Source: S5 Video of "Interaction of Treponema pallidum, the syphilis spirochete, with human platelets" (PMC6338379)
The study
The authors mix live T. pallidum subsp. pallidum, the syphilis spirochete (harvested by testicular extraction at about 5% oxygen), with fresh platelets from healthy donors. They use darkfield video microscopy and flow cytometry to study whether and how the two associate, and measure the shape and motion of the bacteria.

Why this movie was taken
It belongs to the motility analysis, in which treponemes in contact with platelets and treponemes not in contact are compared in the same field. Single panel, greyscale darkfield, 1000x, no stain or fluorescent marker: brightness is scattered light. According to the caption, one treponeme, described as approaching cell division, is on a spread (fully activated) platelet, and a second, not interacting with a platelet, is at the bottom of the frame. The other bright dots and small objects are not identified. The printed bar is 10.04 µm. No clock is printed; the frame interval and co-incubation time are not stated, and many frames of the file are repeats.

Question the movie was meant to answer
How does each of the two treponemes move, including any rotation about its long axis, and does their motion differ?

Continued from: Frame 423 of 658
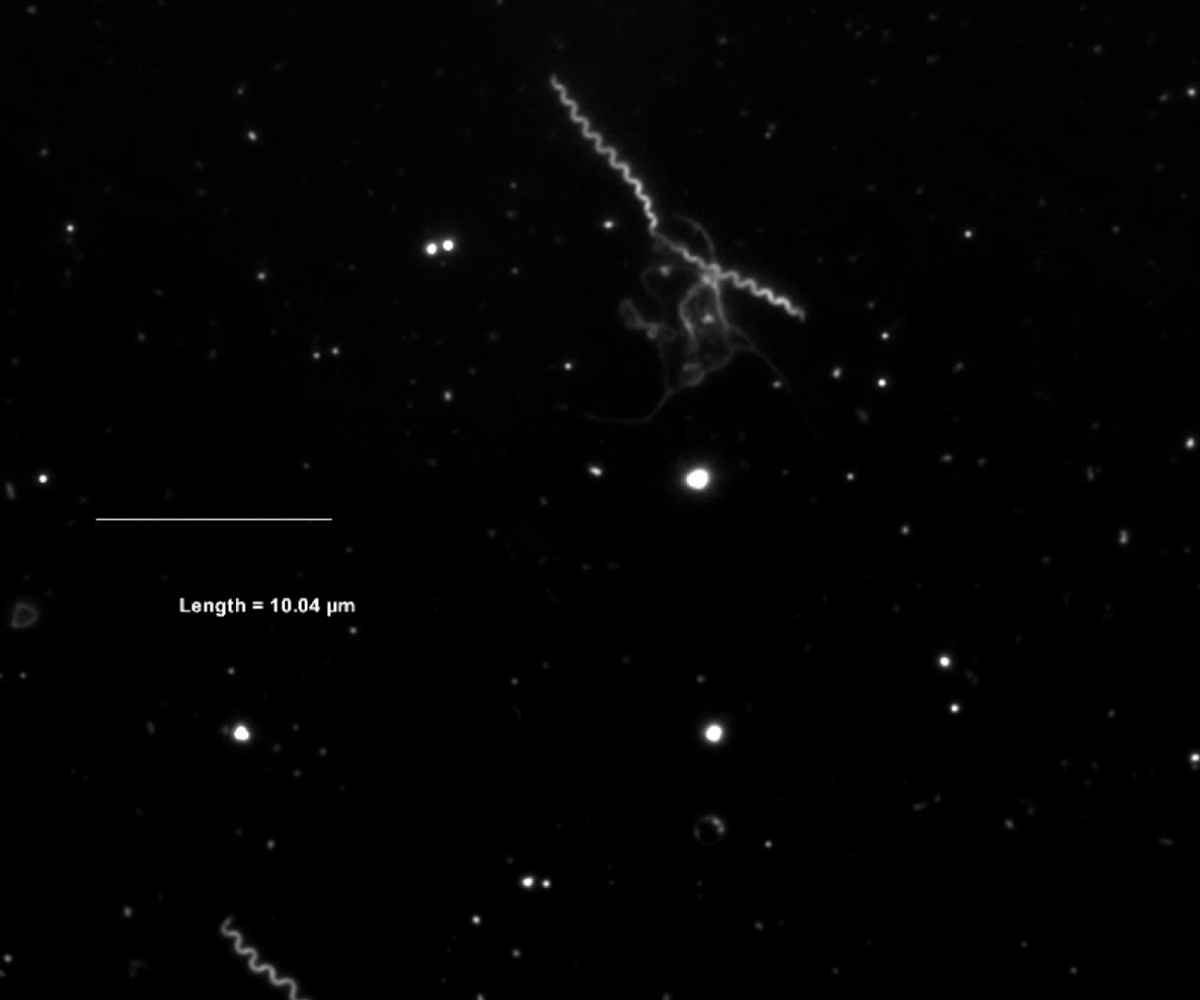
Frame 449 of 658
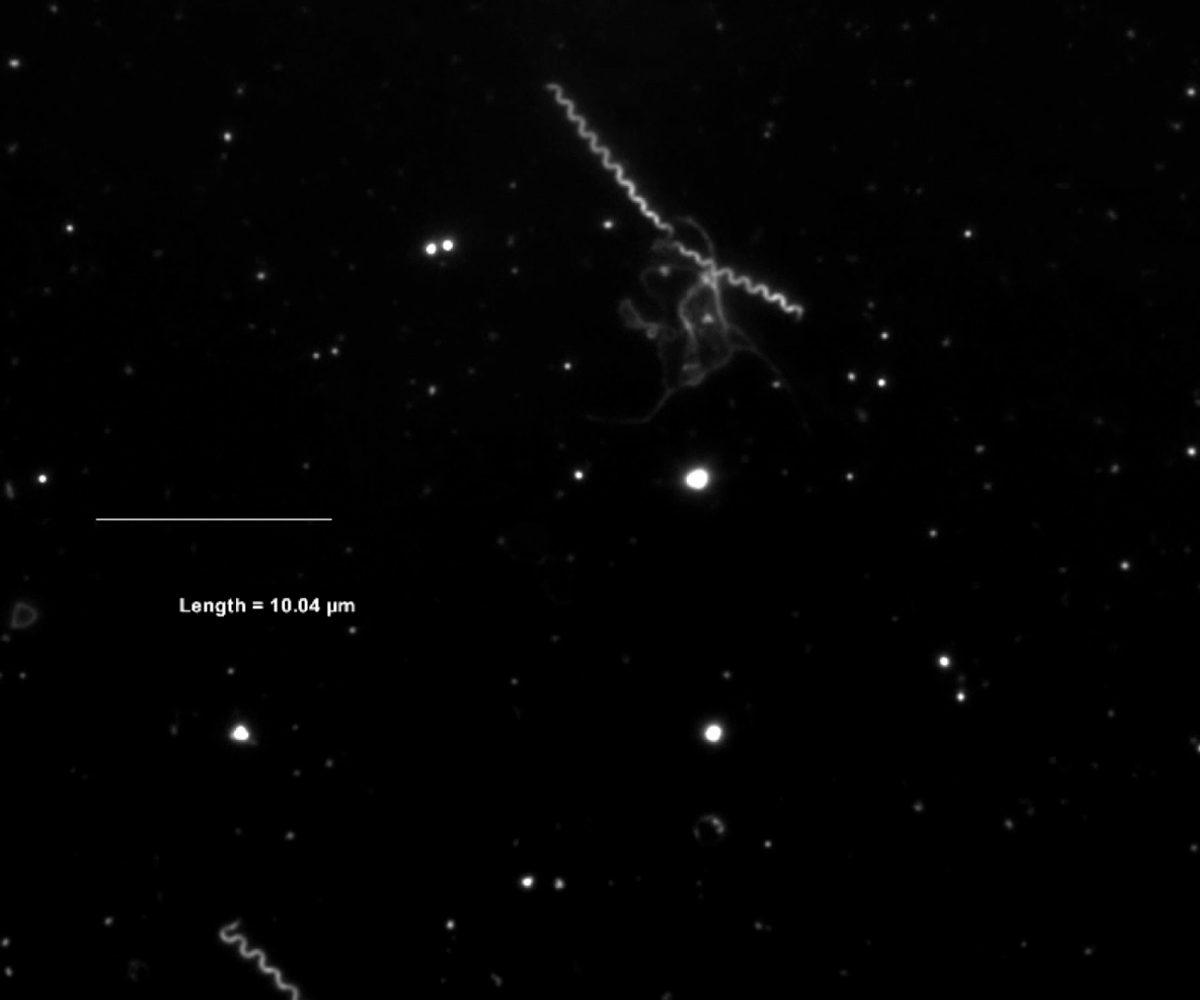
The dividing treponeme keeps its opposed waves going: nearly two wavelengths pass down the outer arm and just over one down the arm on the platelet, each toward the division link. The inner end of the outer arm swings in, out and in again by about 0.7 µm, ending almost in line with its partner. The link shows as a continuous strand when the outer arm is out, and as a short, steep connection when it is in, passing close to a dim, stationary patch of the platelet. A persistent link that tilts or bends with each swing would do this.

The platelet-side arm lies offset from its partner on the first inward swing but lines up with it on the second. That fits two halves turning at different rates, which fall in and out of step, better than regular coupling.

The free treponeme opens its end at first, then bends it into a hook that grows wider, while its crests shift about a third of a wavelength away from the tip. It does not close the ring this time. Neither cell travels and the platelet's folds hold still, while the small particle keeps moving to and fro along the arching filopodium.

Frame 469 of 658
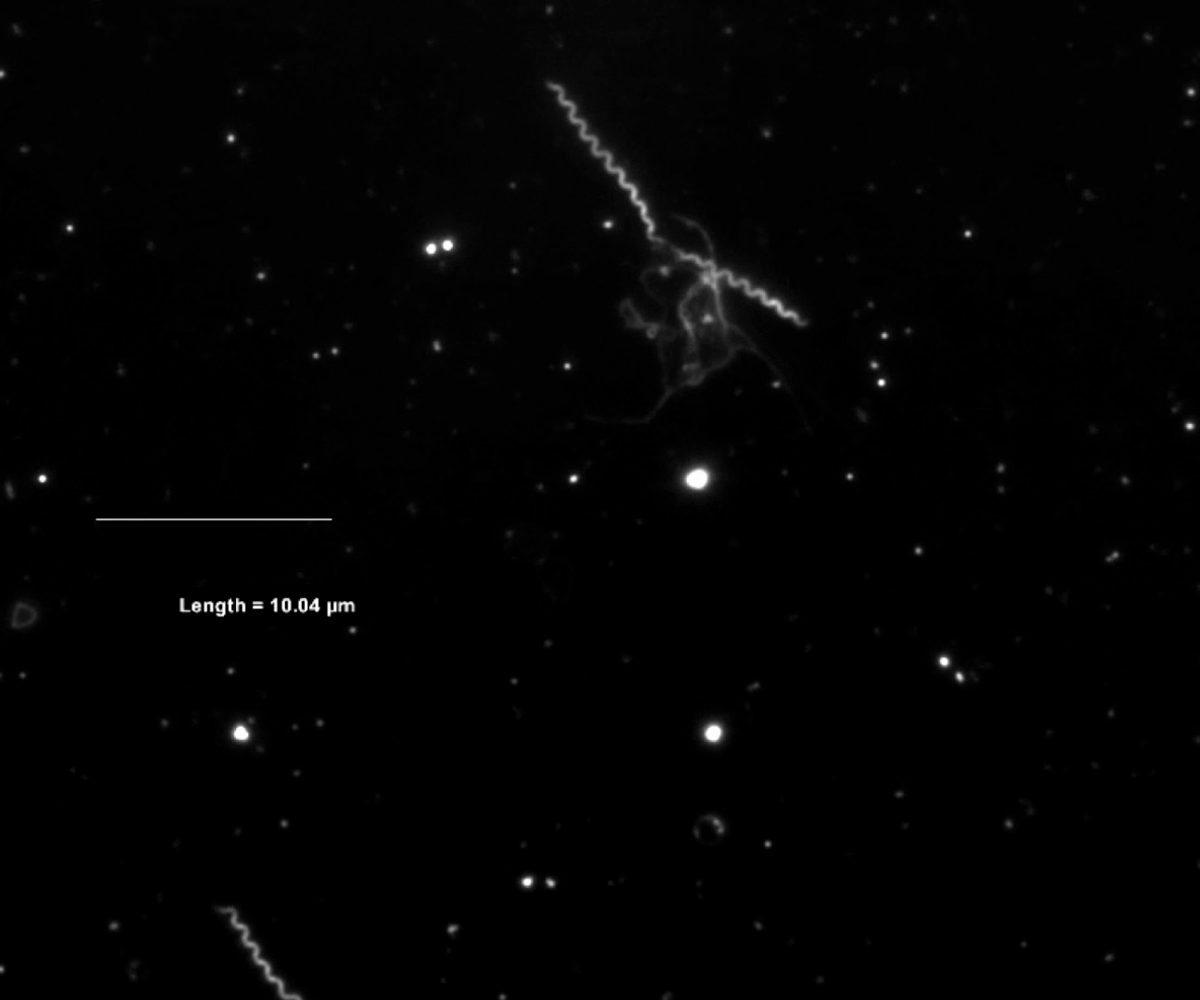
The free treponeme changes how it moves. Its wide hook flips over and uncurls fairly abruptly, extending the end about 0.7 µm. Earlier openings came with its waves shifting back toward the tip; this time the crests keep running away from the tip, about half a wavelength in all. A turn continued in one direction, instead of being reversed, would flip the hooked end over like this. Its flagella probably drive it past a point where it had been turning back; slight sliding may add to the reach.

The dividing treponeme continues as before. Just over one wavelength passes down the outer arm toward the division link, and its inner end swings out by about 0.7 µm, returns nearly in line with its partner, then swings out again. About one wavelength passes down the platelet-side arm from the other side. That arm is arched during the first outward swing and fairly straight during the second, when its free tip has shifted by about 0.4 µm. Separate drive across a flexible link remains the better guess. The link's visibility does not simply follow arm position; tilt probably contributes.

Neither cell travels, and the platelet's folds stay still.

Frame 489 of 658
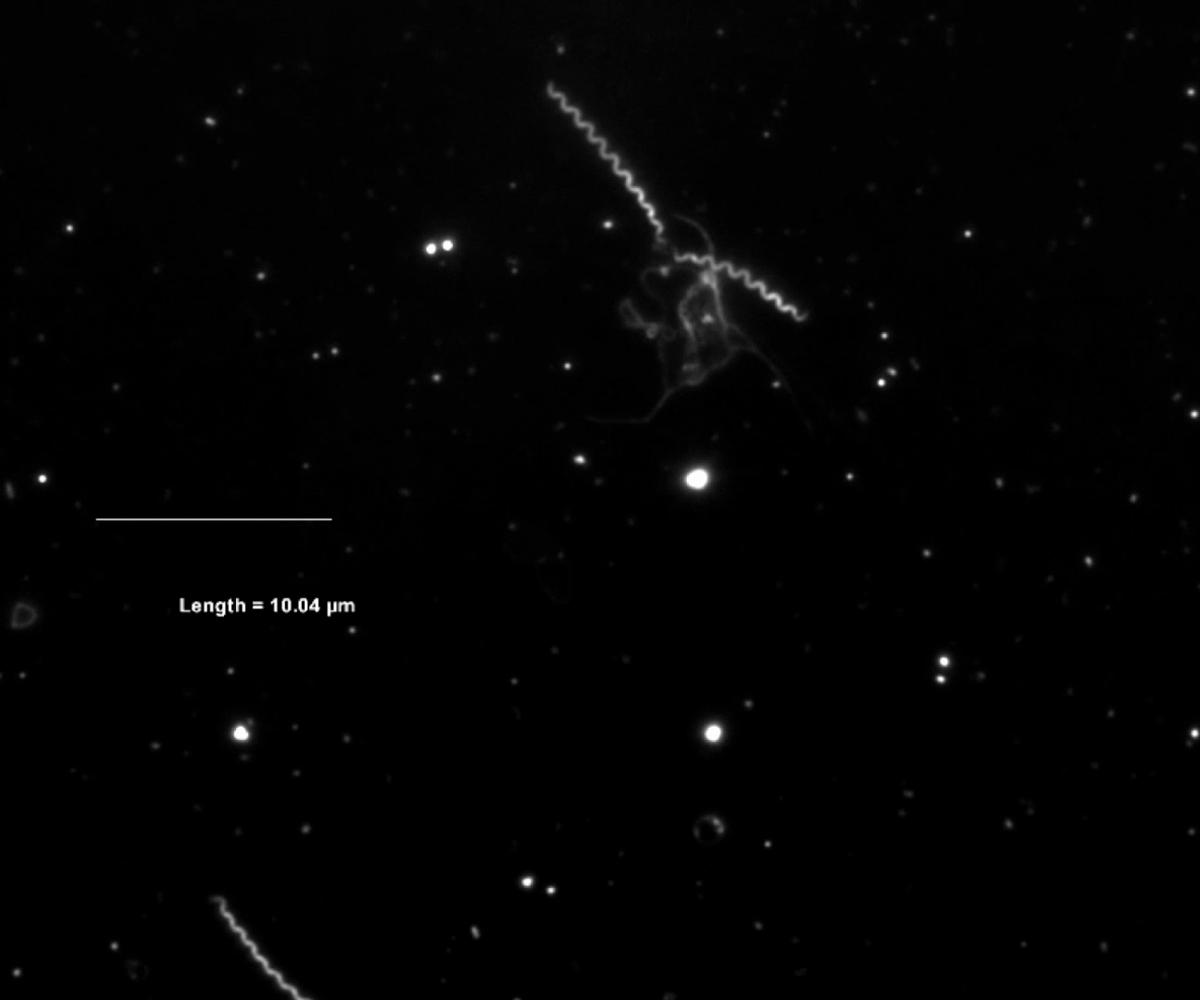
The free treponeme now carries waves steadily one way, from its visible tip toward the hidden part of the body, about three-quarters of a wavelength in this interval. As it does so its waveform changes: the waves flatten to about half their earlier height and shorten from about 1.0 to 0.8 µm, and the end reaches about 0.5 µm farther out. The small tip bend flips from side to side as the waves pass, as an end turning about the long axis would. Continuous flagellar rotation could both turn the cell and reshape it; in *Leptospira*, too, flagellar rotation sets the shape of the cell ends (PMC7225975). Sliding alone cannot explain it, because the tip moves outward while the crests move inward.

The dividing treponeme repeats its cycle. About one and a third wavelengths pass down the outer arm toward the link, and its inner end swings in by about 0.7 µm and back out with its last waves curved. The platelet-side arm, with just over one wavelength passing the opposite way, is fairly straight early and arches late. This again suggests separately driven halves across a flexible link.

The platelet's folds hold still and neither cell makes sustained progress.

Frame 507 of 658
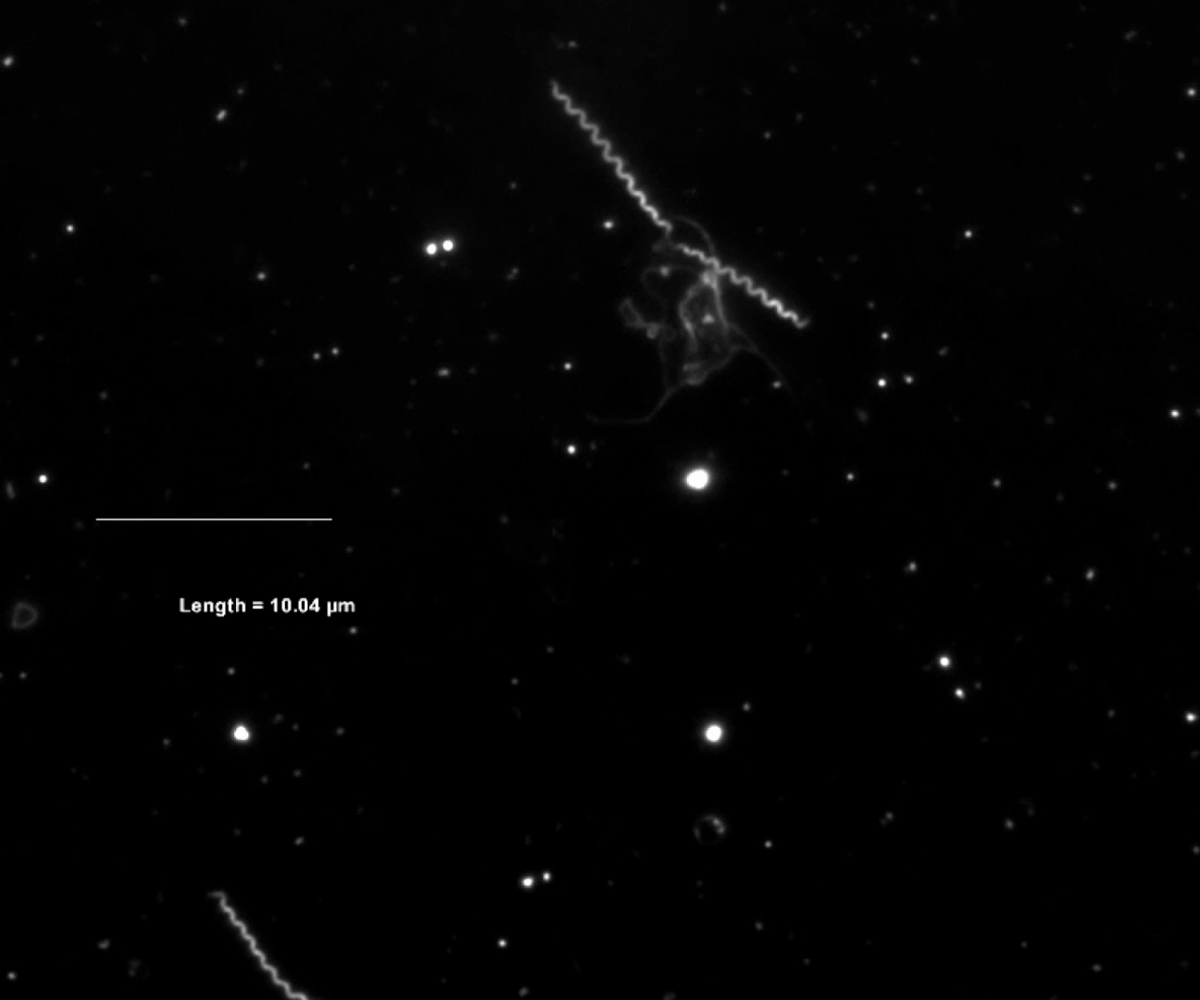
Both treponemes now turn steadily in place. The free cell stays extended with a gentle bow, yet its crests run about two-thirds of a wavelength farther from the tip, and its small tip bend swings from one side to the other and back. The absence of recoiling therefore does not mean that its motors have stopped: the end is gyrating as the waves pass. Its tip creeps about 0.25 µm farther out while the crests move inward, so wave motion rather than sliding dominates.

The dividing cell sends about one wavelength down each arm toward the division link. The inner end of the outer arm swings in, out and in again by about 0.6 µm, while its far tip stays near the same place. The arm on the platelet relaxes its arch and straightens; its inner end shifts toward its partner and its free tip about 0.2 µm the other way, so this half pivots slightly near the platelet margin. The two halves end closer to line, a phase they have passed through before.

The platelet's folds and filopodia hold still, and neither cell travels. Waves without progress suggest that both cells are held, the free one perhaps at its unseen end.

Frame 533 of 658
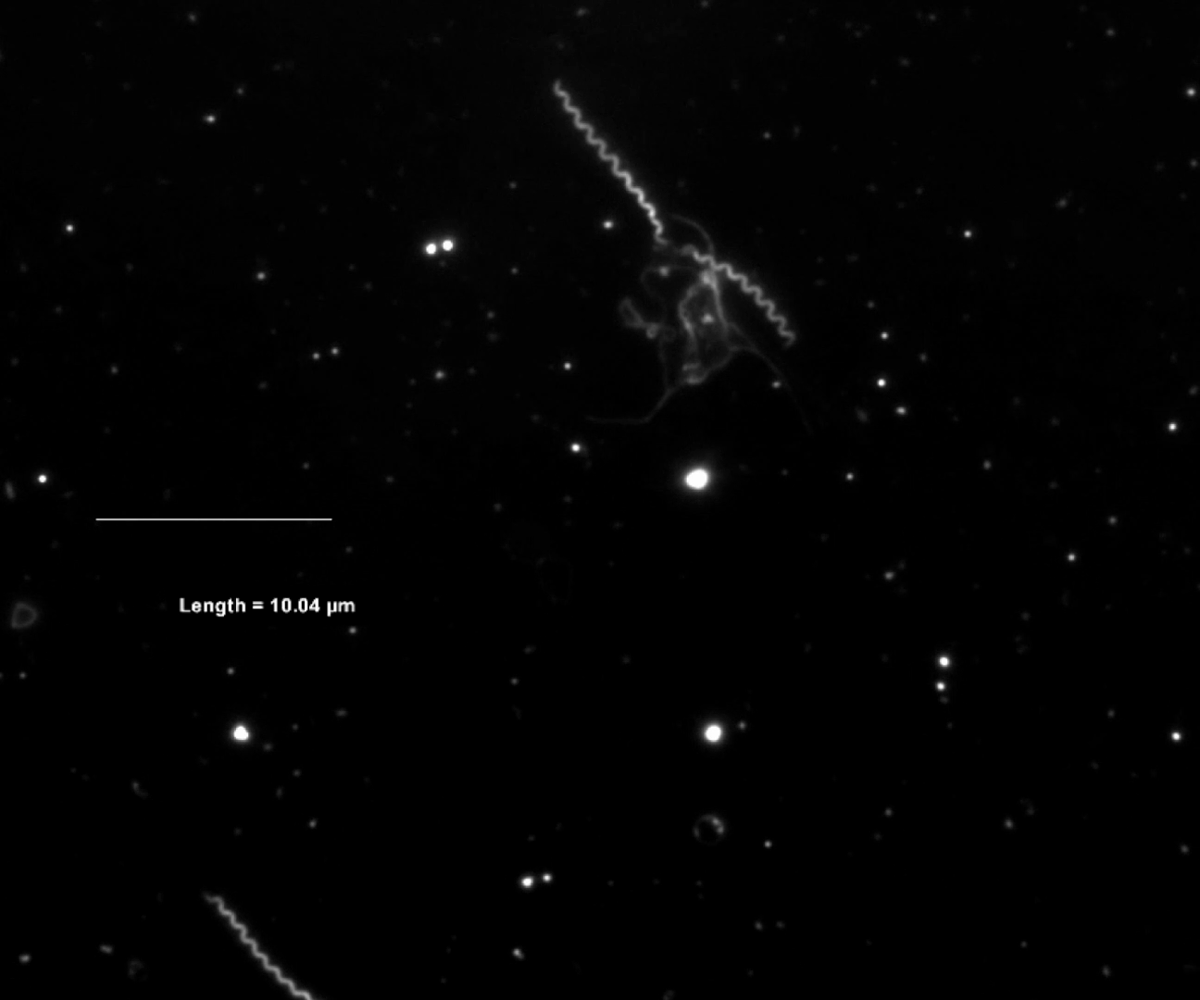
The arm on the platelet makes its largest excursion so far: late in the interval it bends abruptly into a strong arch and its free tip moves about 0.7 µm. Its waves keep running toward the division link throughout, nearly one and a half wavelengths, so the arch is added to the turning rather than replacing it. A wider bend of the turning half, or brief slack where it crosses the platelet, could do this. The platelet's folds and filopodia stay still, so contact leaves the overhanging part of this arm free to sweep widely.

The outer arm passes nearly two wavelengths toward the link, and its inner end swings out, in and out again by about 0.7 µm. One outward swing comes with a strong arch in the partner and one without, which again fits separately driven halves.

The free treponeme stays uncurled and turns steadily: its crests run more than one wavelength away from the tip, and the tip bend switches sides with them. The tip ends where it began. Steady waves with no net movement of the tip point to turning in place rather than sliding. Neither cell makes sustained progress.

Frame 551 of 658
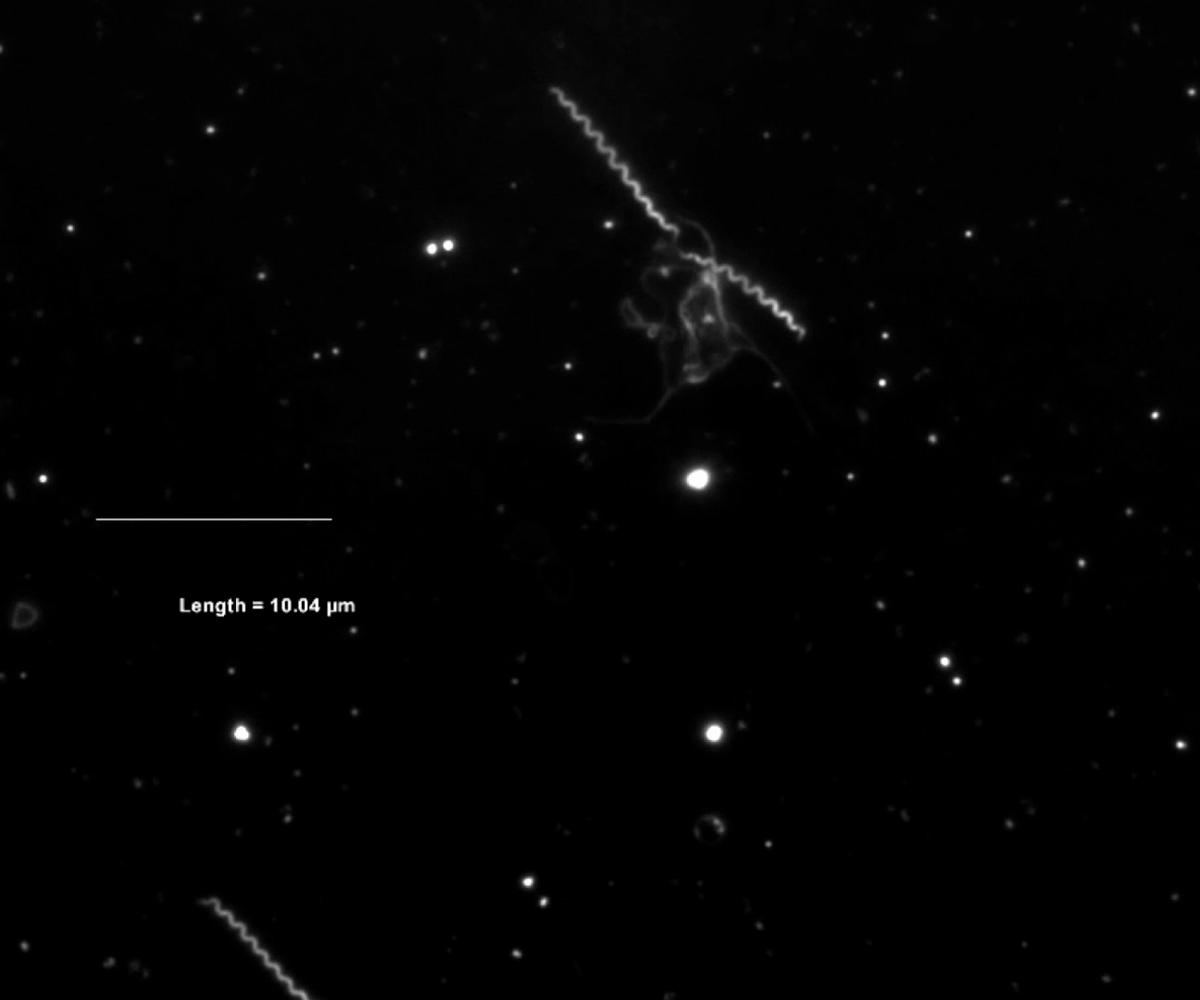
Both treponemes continue to turn in place. In the dividing cell, about one and a half wavelengths pass down the outer arm toward the division link, and its inner end swings in, out with its last waves curved, and in again by about 0.7 µm. The arm on the platelet passes just under one wavelength toward the link from the other side. It partly releases its strong arch early, and its free tip eases back by up to 0.4 µm without following its partner's swings. The slow release of the arch is thus separate from the quicker turning of each half. The link is hard to see at the end, probably because its tilt changes.

The free treponeme stays extended, and its crests run nearly one wavelength away from the tip while the tip bend swings from one side to the other. Its flagella are therefore still working even though the overall outline hardly changes. Its tip stays within about 0.3 µm of one place. The platelet's folds and filopodia remain still, and neither treponeme travels.

